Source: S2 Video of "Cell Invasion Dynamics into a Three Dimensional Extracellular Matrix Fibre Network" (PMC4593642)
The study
The authors build a computational model of how filopodia and whole cells enter a 3D network of extracellular matrix fibres, and compare it with live imaging of human umbilical vein endothelial cells (HUVECs) migrating into collagen I gels in microfluidic devices. Medium contained VEGF and S1P; cells sprouting into the gel were imaged by confocal microscopy with a 60x objective.

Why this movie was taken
It is an experimental observation of a filopodium among collagen fibres, used to define filopodial behaviour for the model. Green is GFP expressed by the HUVEC and marks the filopodial tip and shaft; white/grey lines are collagen fibres, seen by reflected light. The movie uses single optical slices, not projections, so material outside the slice is not shown. The small inset at top right shows a wider field, with a yellow box. 30 frames; the printed clock runs from 0 to about 60 min, so about 2 min per frame. Scale bar 2 µm. The gel pH used here is not stated.

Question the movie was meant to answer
How do the filopodial tip and the nearby collagen fibres behave over time, and is there any relation between them?

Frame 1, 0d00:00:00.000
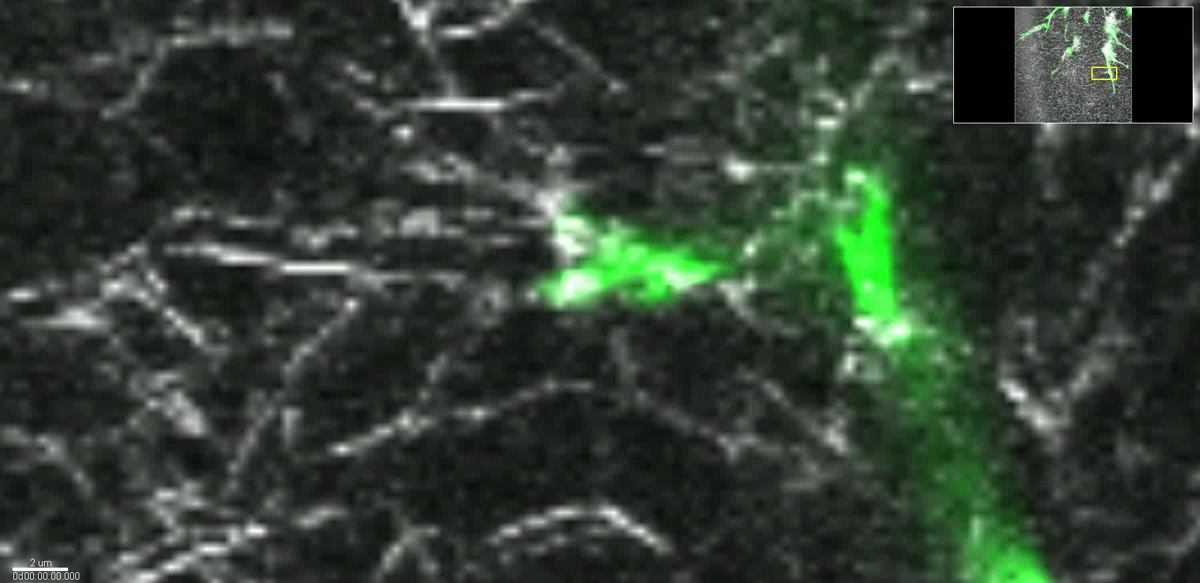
An endothelial cell sprouting into collagen I is probing the network with a side branch. The GFP-filled main process runs past on one side, and a separate GFP-bright tip lies about 3.5 µm away among the fibres. The two are one structure: the wide-field inset and a depth projection of the same cell at this time (the study's S11 movie) show the tip joined to the main process by a broad base, most of which lies outside this slice. The bright rod on the main process is likewise only the part of its thickness that this slice cuts.

In cells like this, VEGF and S1P signalling through Rho-family GTPases promotes actin assembly that pushes filopodia outward; in endothelial tip cells, matrix-induced CDC42 activity is needed for filopodial bursts (PMC4528263). Integrins at the tip bind collagen and couple it to retrograde actin flow and myosin II, so an adherent tip can pull as well as extend. A slack fibre may be reeled in, while a taut or well-anchored one can resist. The movie asks whether tip and fibre movements are linked.

At the start, the tip is already engaged. The part in the slice is about 6–7 µm long, narrow toward the main process and broadened into two prongs at its far end, where strong collagen reflection overlaps the GFP. Several fibres ahead converge on it or run along its axis, whereas those elsewhere point in many directions. That would fit earlier pulling, but one frame cannot separate it from a tip that grew along pre-existing fibres; fibre displacement would be the test.

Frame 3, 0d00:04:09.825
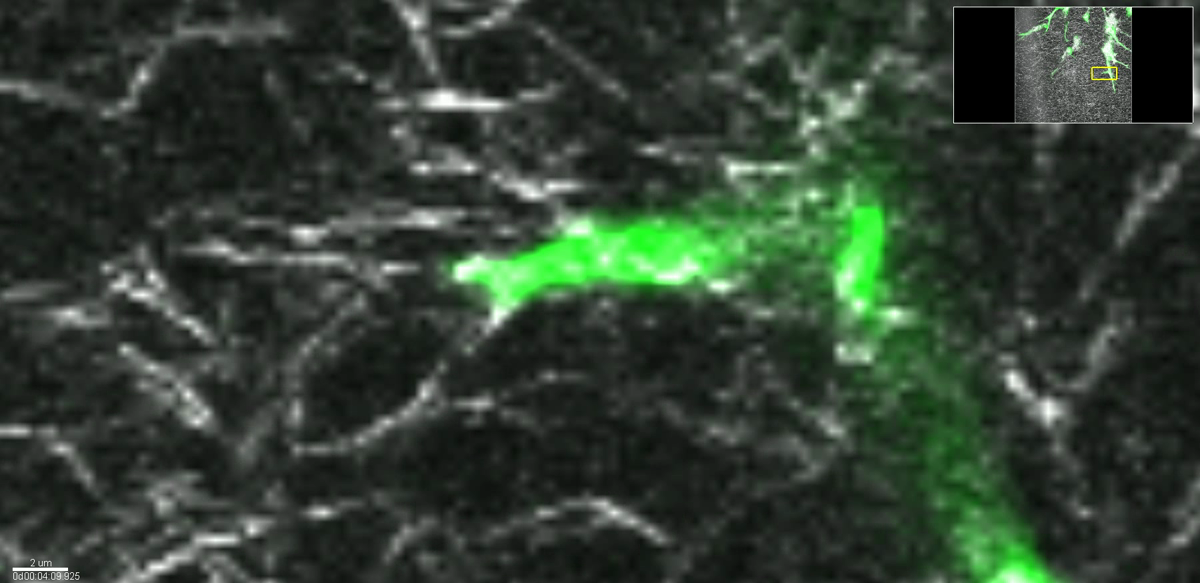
The endothelial protrusion has advanced along its existing axis, leaving its leading edge about 3 µm farther from the main process. It went out in a burst: within the first two minutes a slender extension grew about 4 µm (nearly 2 µm/min) from the prong lying along the fibre axis, joined to the thicker body by a narrow neck. The front then slipped back about 1 µm while the neck filled out, so thin probing was followed by thickening. Actin polymerisation probably drove the probe and cytoplasm then filled it. Distant fibres hardly changed through these steps, so the focus was steady and the growth is real; a depth projection of the same cell (S11 movie) also shows the branch about 4.5 µm longer.

The other original prong did not advance. The new front is again forked, and one fork meets an oblique collagen fibre that now appears continuous with it, suggesting fresh adhesion. Surrounding fibres have barely moved, by about 0.2 µm or less beside the branch. So far this favours growth along available fibres over strong pulling; light tension remains possible.

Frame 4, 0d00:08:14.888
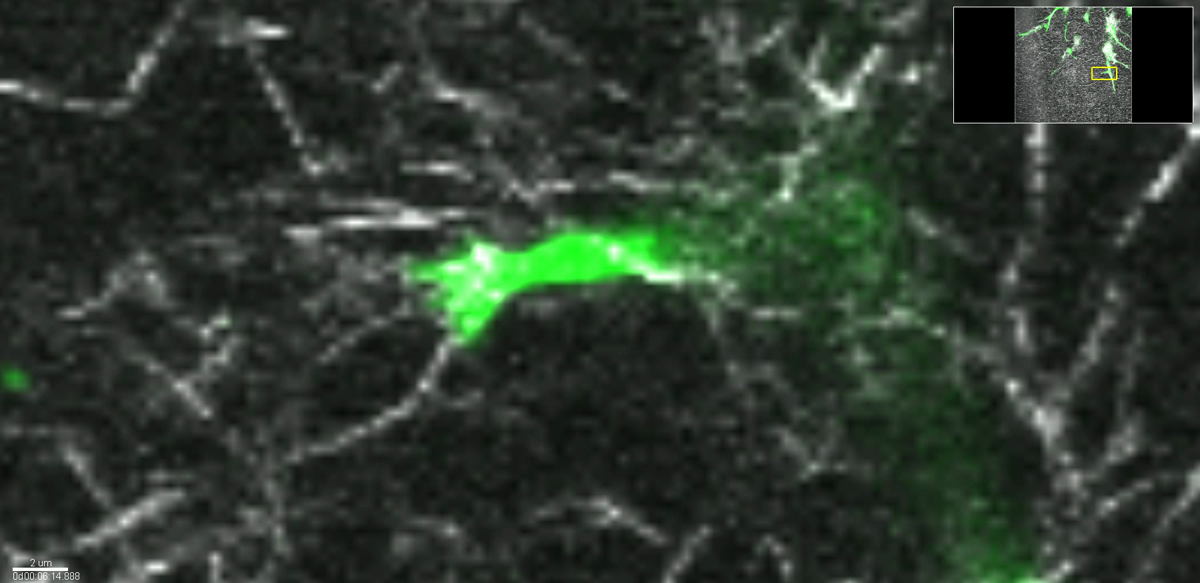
The endothelial tip is still advancing, now by spreading as well as lengthening. The frame's own clock reads about 6 min 15 s, so only two minutes have passed, and the leading edge has moved about 2 µm, half as far as in the first burst. The two forks have become a broad fan joined to the body by a waist. One fork continues along the original axis. The other has extended about 1.5 µm beside the oblique collagen fibre, which stays continuous with it and supports the earlier suggestion of adhesion. Actin assembly at both forks, with integrin anchorage to the fibre, probably drives this.

That fibre has barely shifted, and slightly away from the body if at all, so the tip seems to be climbing it, not reeling it in.

The rear of the GFP-bright part also seems to have moved forward, but this is not cytoplasm leaving the base. The main process has dimmed and distant fibres have changed in the same step, so a different depth is being cut, and a depth projection of the same cell (S11 movie) still shows a thick, unbroken base at about 4 and 8 min.

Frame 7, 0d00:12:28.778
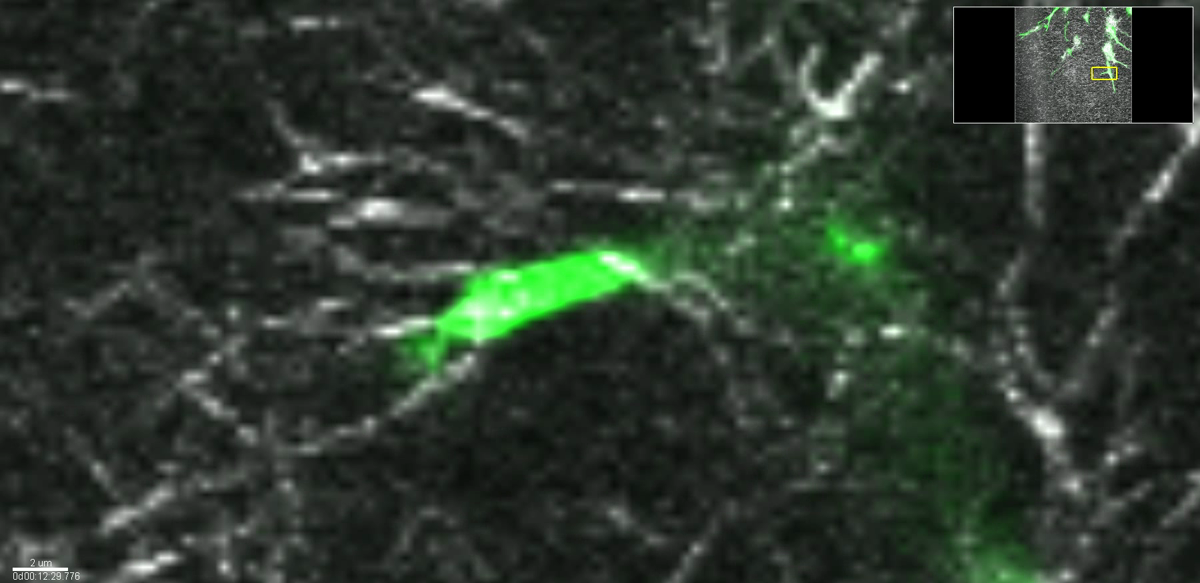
The endothelial tip is turning toward the oblique collagen fibre, favouring one branch over the other. Within two minutes the waist filled, turning the fan into a thick wedge. The prong on the original axis then withdrew by roughly 2 µm and is now only a blunt shoulder, while a slender probe grew out on the side of the oblique fibre. Branches probably compete for actin and membrane, with firmer integrin anchorage helping one persist.

By the end the probe has dimmed within the slice, but the cell has not pulled it back. A depth projection of the same cell (S11 movie) shows the branch reaching about 2 µm farther at 12.5 min than at 8 min and continuing in this new direction, about 2 µm beyond the end of the bright part seen here. The advance therefore goes on with the tip leaving this plane.

The oblique fibre looks straighter and its visible near end lies closer to the body, but the collagen has changed gradually across the field, so this may be another stretch of fibre. In the projection, fibres beside the branch moved less than 0.2 µm while the tip advanced, which does not support strong traction.

A compact GFP-bright spot has appeared beside the tip's base. It lies within the outline of the main process, so it is probably the surface of that process grazing the slice.

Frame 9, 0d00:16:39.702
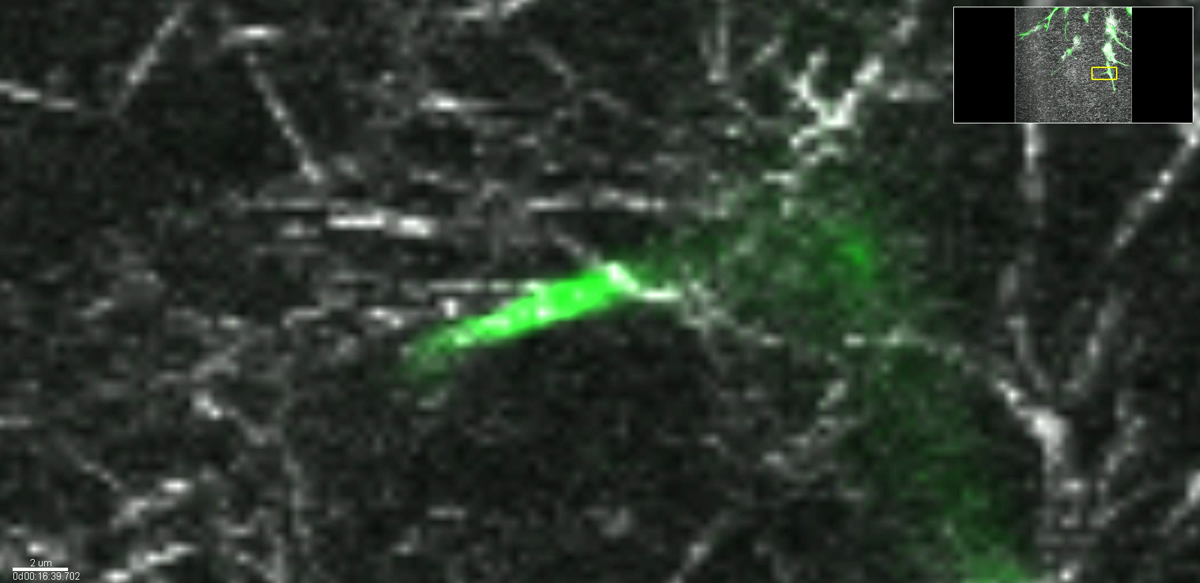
The endothelial branch is holding its reach while it thins. A depth projection of the same cell (S11 movie) places the real tip almost where it was at 12.5 min, still about 2 µm beyond the bright part in this slice, so the fading of the last 1–2 µm here is the tip lying at another depth, not withdrawal. The leftover shoulder on the original axis disappeared within the first two minutes, and the part in the slice then tapered from about 2.5 µm to 1.5 µm wide. The branch also narrows somewhat in projection, especially toward its end. Loss of side-branch actin and flow of cytoplasm rearward, perhaps with myosin II contraction, could explain real thinning; the last step also samples a different depth, which exaggerates it.

The rear end of the bright part is not a cell end: the branch continues from there to the main process, so the bright collagen across it is simply a fibre touching or crossing the branch midway. The oblique fibre has faded beyond the tip as the depth changed, which leaves the suggestion of pulling on it untestable here. Fibres beside the branch moved less than 0.3 µm in projection, with no clear inward pull. The GFP spot within the main process brightened, then became a small faint patch.

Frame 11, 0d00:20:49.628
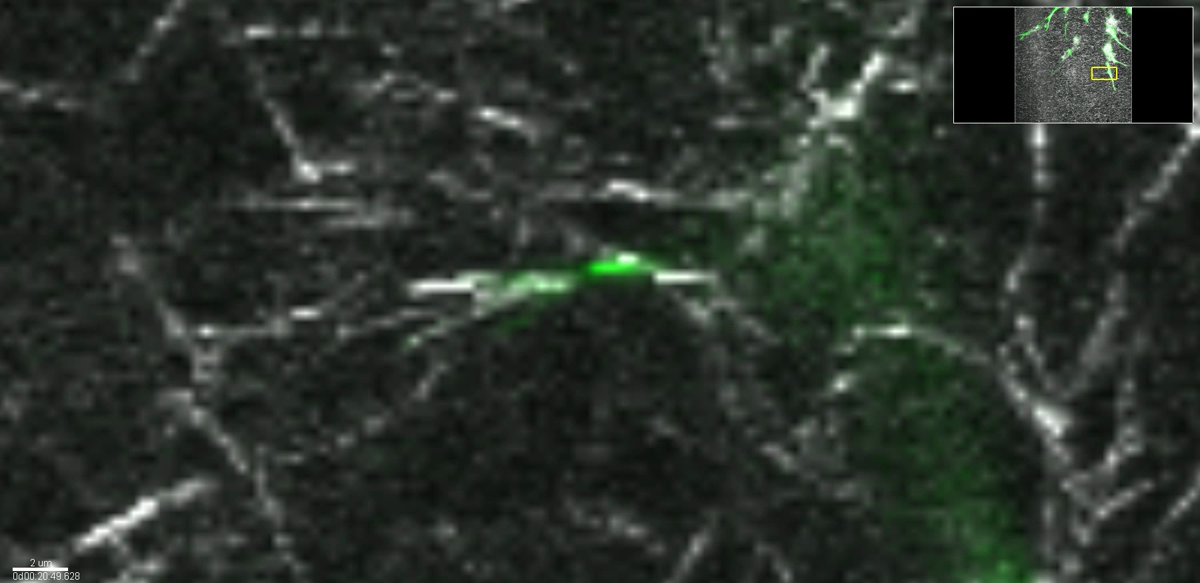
The endothelial branch is collapsing, and this is a real retraction. In the slice it first thinned to about 1 µm while losing only about 1–2 µm of length, then its outer part broke into weak GFP streaks, leaving a bright piece about 2–3 µm long. A depth projection of the same cell (S11 movie) shows the whole event: in four minutes the tip has come back about 4.5 µm, and the middle of the branch has shrunk from about 2.6 µm to a thread well under 1 µm, still attached to a broad cone on the main process. Thinning along with shortening fits cytoplasm draining rearward as protrusive actin disassembles, perhaps helped by myosin II. The main process keeps its GFP, so bleaching is unlikely.

The bright piece is a stretch of that thread, not the base of the branch, so its contact with the bright collagen at its rear does not mark where the cell is anchored. Collagen strands now stand out where the branch lay, and faint GFP lingers along one, as if the last thread lies on a fibre. Fibres beside the branch moved only about 0.1–0.2 µm in projection, no more than distant ones, so there is no clear recoil as the branch lets go. Convergence of strands alone is not evidence of pulling.

The faint GFP spot within the main process outline has gone from the slice.

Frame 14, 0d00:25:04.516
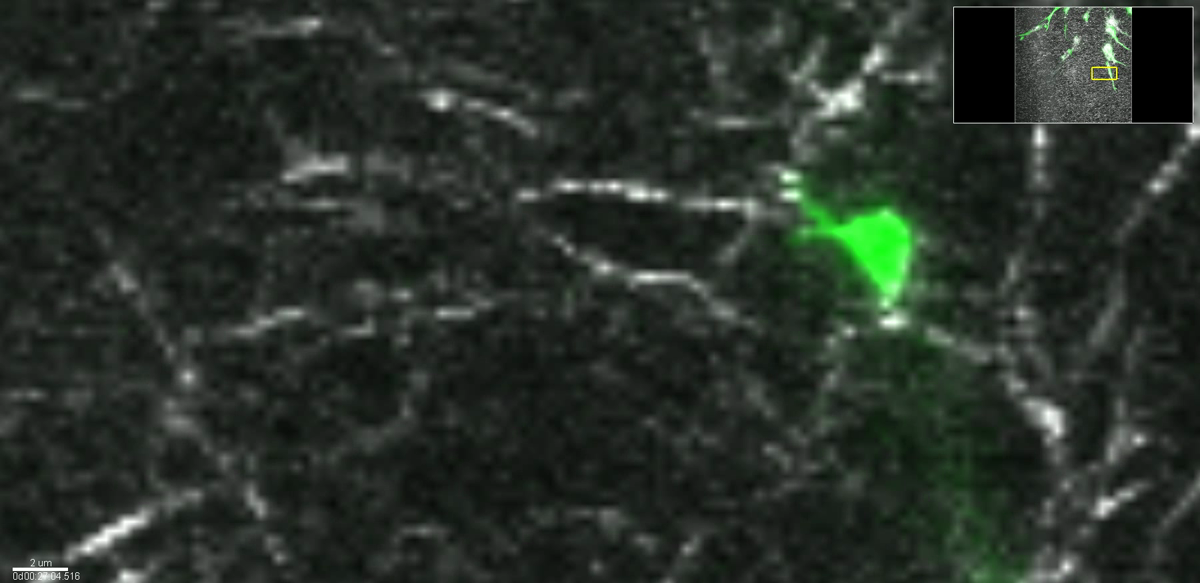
The endothelial cell is withdrawing the rest of its side branch into the main process, which is swelling into the slice at the branch base. The frame's own clock reads about 27 min. The last piece of the branch faded almost completely within two minutes. A depth projection of the same cell (S11 movie) confirms the loss: by 25 min only a short stub remains, the tip having come back about another 5.5 µm, roughly 1.4 µm/min. The collagen that lay beside it moved only about 0.3 µm away from the main process, barely more than distant fibres, arguing against strong stored tension.

A short GFP-bright streak then appeared within the main process's faint haze and, two minutes later, became a wedge about 4 µm long with two thin prongs facing the old branch's territory. Nearby and distant fibres hardly changed during that last step, so the cell surface itself moved into the plane. The wedge lies inside the outline of the main process, so it is better read as a bulge of that process than as a new side protrusion. Cytoplasm returning from the branch might feed it, which is a guess.

The longer prong reaches a bright collagen node that was already there and has not moved detectably, and a lower corner touches another existing fibre. These may be small footholds for the cell surface, with no clear pulling.

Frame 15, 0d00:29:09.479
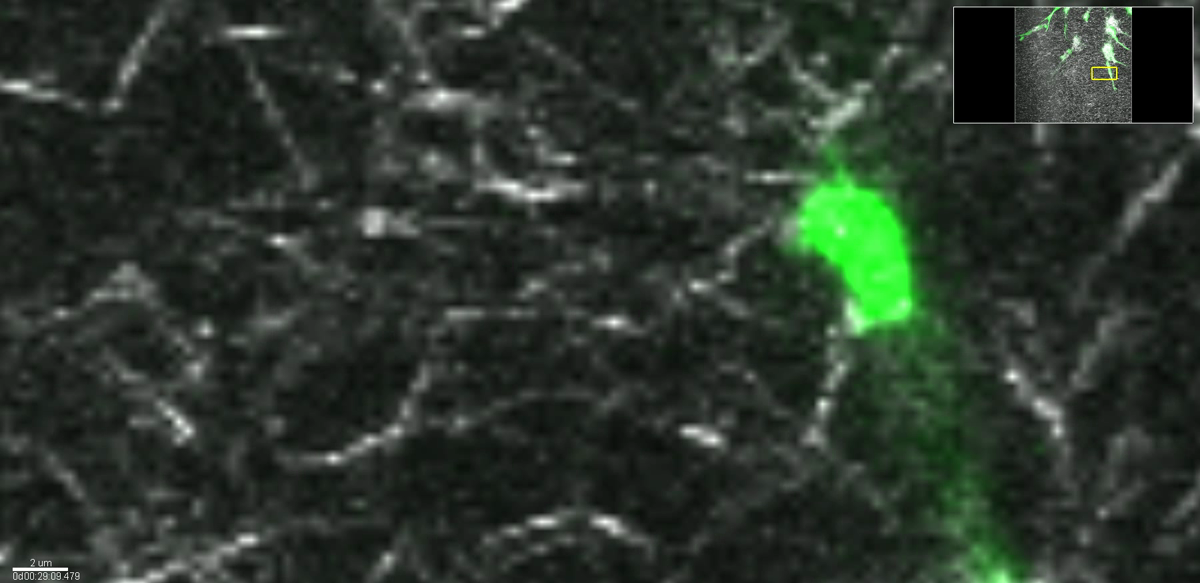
The endothelial main process now shows much more of its thickness in the slice, while the side branch is gone. In the two minutes since the last frame the GFP wedge has become a stout, curved lobe about 6 µm long and 3 µm wide, and its separate prongs are no longer seen. The lobe lies within the outline of the main process in a depth projection of the same cell (S11 movie), near where a bright rod marked that process at 0–4 min, and the projection shows no side protrusion here beyond a low bump where the branch had been. It is therefore a section through the main process, not a new branch thickening.

Collagen has changed across the whole field in the same step, including far from the cell, and its pattern has moved back toward that seen at the start. A different depth is being cut, and this probably accounts for much of the apparent growth. Real swelling at the old branch base may add to it.

The side branch does not return to view although the slice is again nearer its early depth, which supports true retraction. The long fibres facing the prongs have left the slice, so the suggested foothold cannot be tested. Collagen touching the lobe's lower end may be a contact of the main process surface.

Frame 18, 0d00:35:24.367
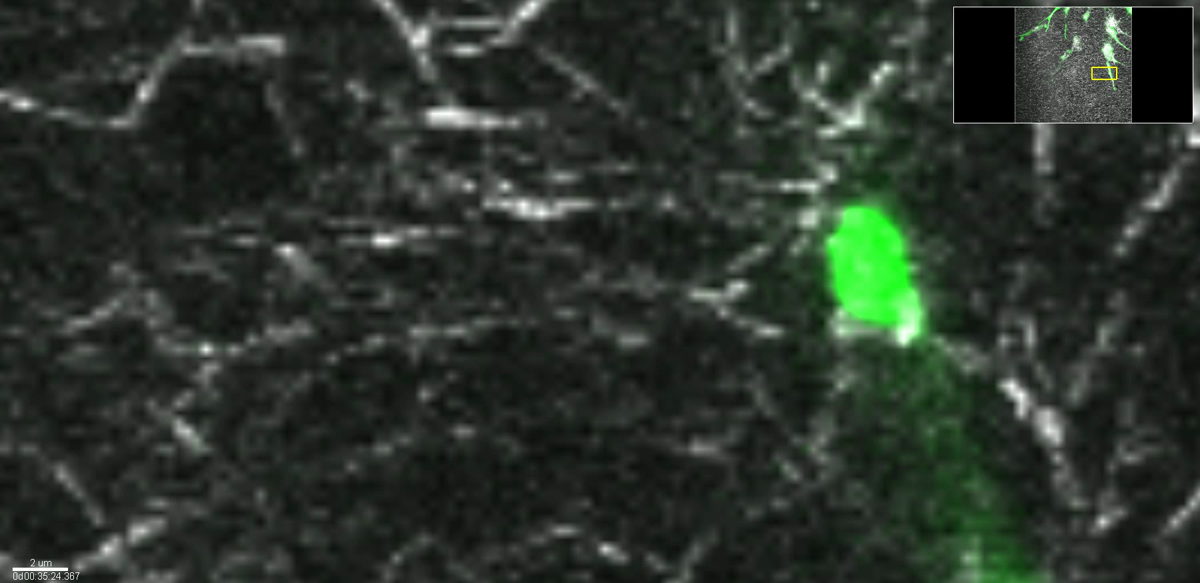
The endothelial main process shows less and less of itself in the slice, with no new branch forming. Its GFP section went from a curved lobe to a rod and finally a compact oval about 5 µm long and 3 µm wide. The faint extension at its front was gone within two minutes. A depth projection of the same cell (S11 movie) shows the process intact, with only a low bump where the branch had been, so the change is in how its surface meets this plane. The surface may be sinking back after its earlier swelling, perhaps through cortical actomyosin tension, although modest changes in depth continue.

Collagen at the section's front corner stayed nearly put as the GFP edge drew back, leaving a small gap. That fits a weak contact, but the process itself has not clearly let go, since only one depth is seen. A bright collagen spot at the other end may be a contact, gathered collagen or a fibre entering the slice.

The collagen does show one coherent movement. Between about 29 and 33 min, fibres in the branch's former territory shifted about 0.4 µm, toward the main process and toward its leading end, while distant fibres moved only about 0.1 µm in projection. Pulling by the main process or relaxation after the branch's loss could do this; the movie reports no force.

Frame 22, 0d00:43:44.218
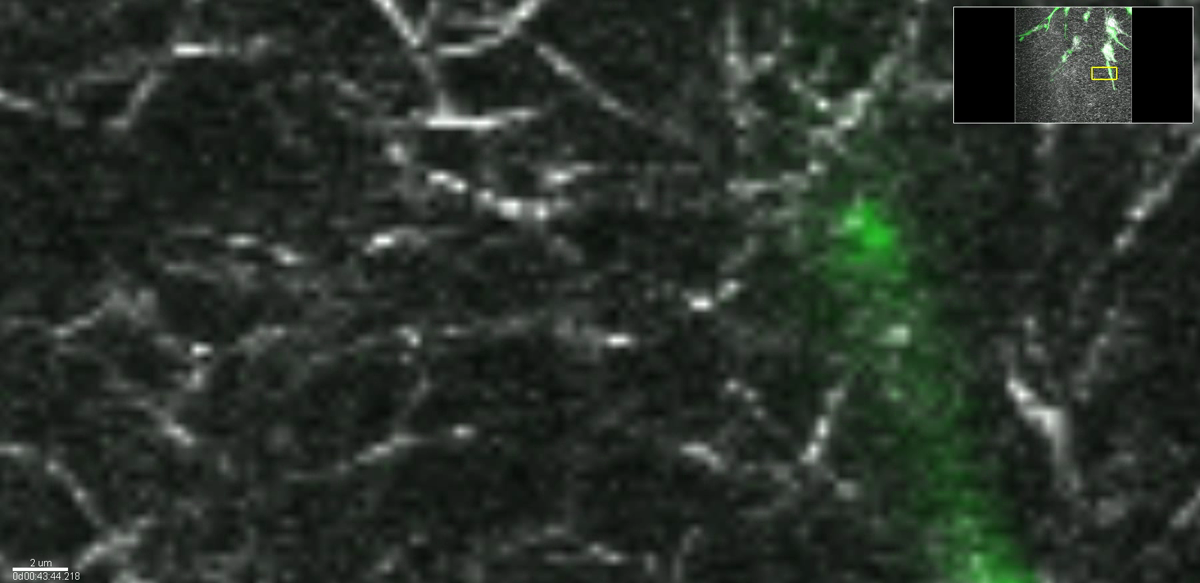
The endothelial cell briefly pushes out a stub at the old branch base, but mostly outside this slice, while less of the main process meets this plane. The GFP section shrank from about 5 to 3.5 µm within two minutes, paused, then fell to a dim spot about 2 µm across. The pause came with a field-wide collagen change that largely reversed afterwards. Because the section was much smaller once a similar depth returned, the surface of the process really has moved out of this plane. The process itself is not being dismantled: it keeps its GFP, and a depth projection of the same cell (S11 movie) shows it running through at full width.

That projection also shows what this slice misses. At about 37 min a blunt stub rises roughly 1.5–2 µm from the side of the main process where the branch had been, with collagen at its edge, and by about 42 min it is down to a low bump. Renewed actin assembly at the old site that fails to hold is a plausible cause.

During the pause the depth is closest to that of the first frame, and the distant fibres look alike, yet the first branch is absent. This confirms that it was truly lost. A collagen spot near one end of the section stayed within about 0.5 µm of its place as the GFP edge moved more than 1 µm, so nothing here shows collagen being dragged.

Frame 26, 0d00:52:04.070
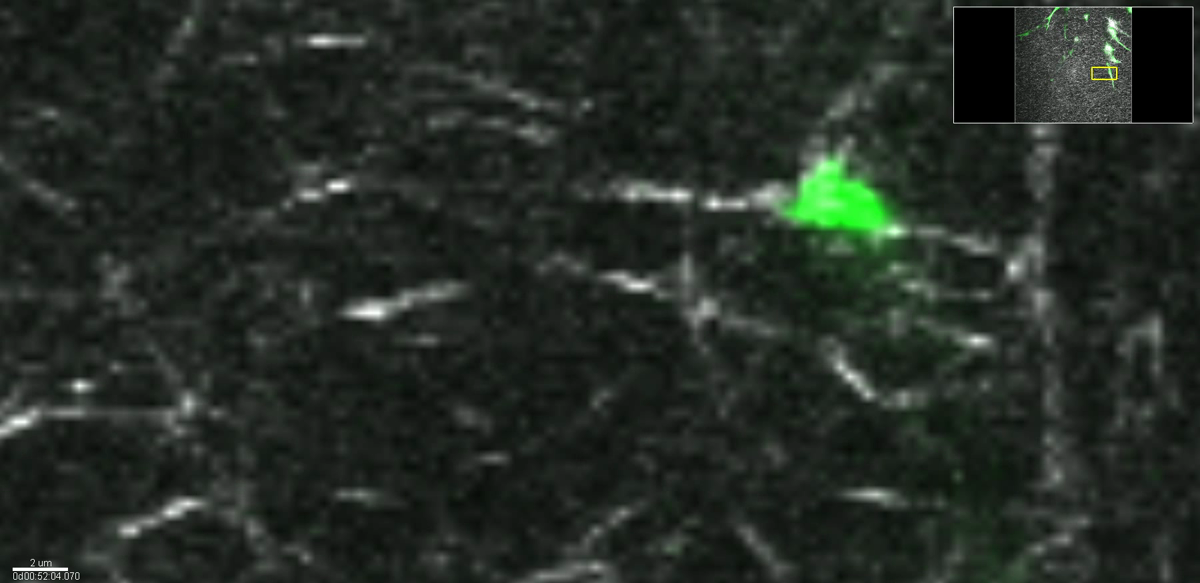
The endothelial main process is bulging into the slice again at its old branch base, this time where collagen fibres meet. The old spot faded within two minutes, then a GFP streak about 3.5 µm long and 1–1.5 µm thick appeared in line with a fibre already there. It thickened to about 2.5 µm and lengthened to nearly 5 µm, then compacted into a wedge with one corner rising about 1 µm beside an oblique strand. The collagen looked much the same just before the streak and at its thickest, so the cell surface really moved here. It is not a full side branch: the streak lies within the outline of the main process in a depth projection of the same cell (S11 movie), which shows at most a low bump at about 50 min. Local actin assembly or cortical swelling against the fibre could each explain it.

Fibres now meet the wedge at opposite ends, suggesting contact. Collagen brightened at one end, perhaps gathered by the cell, but the fibre itself barely moved, so strong pulling remains unsupported. The last step coincides with the largest field-wide collagen change of the movie and a dimmer main process, so the wedge's final shape partly reflects a different depth.

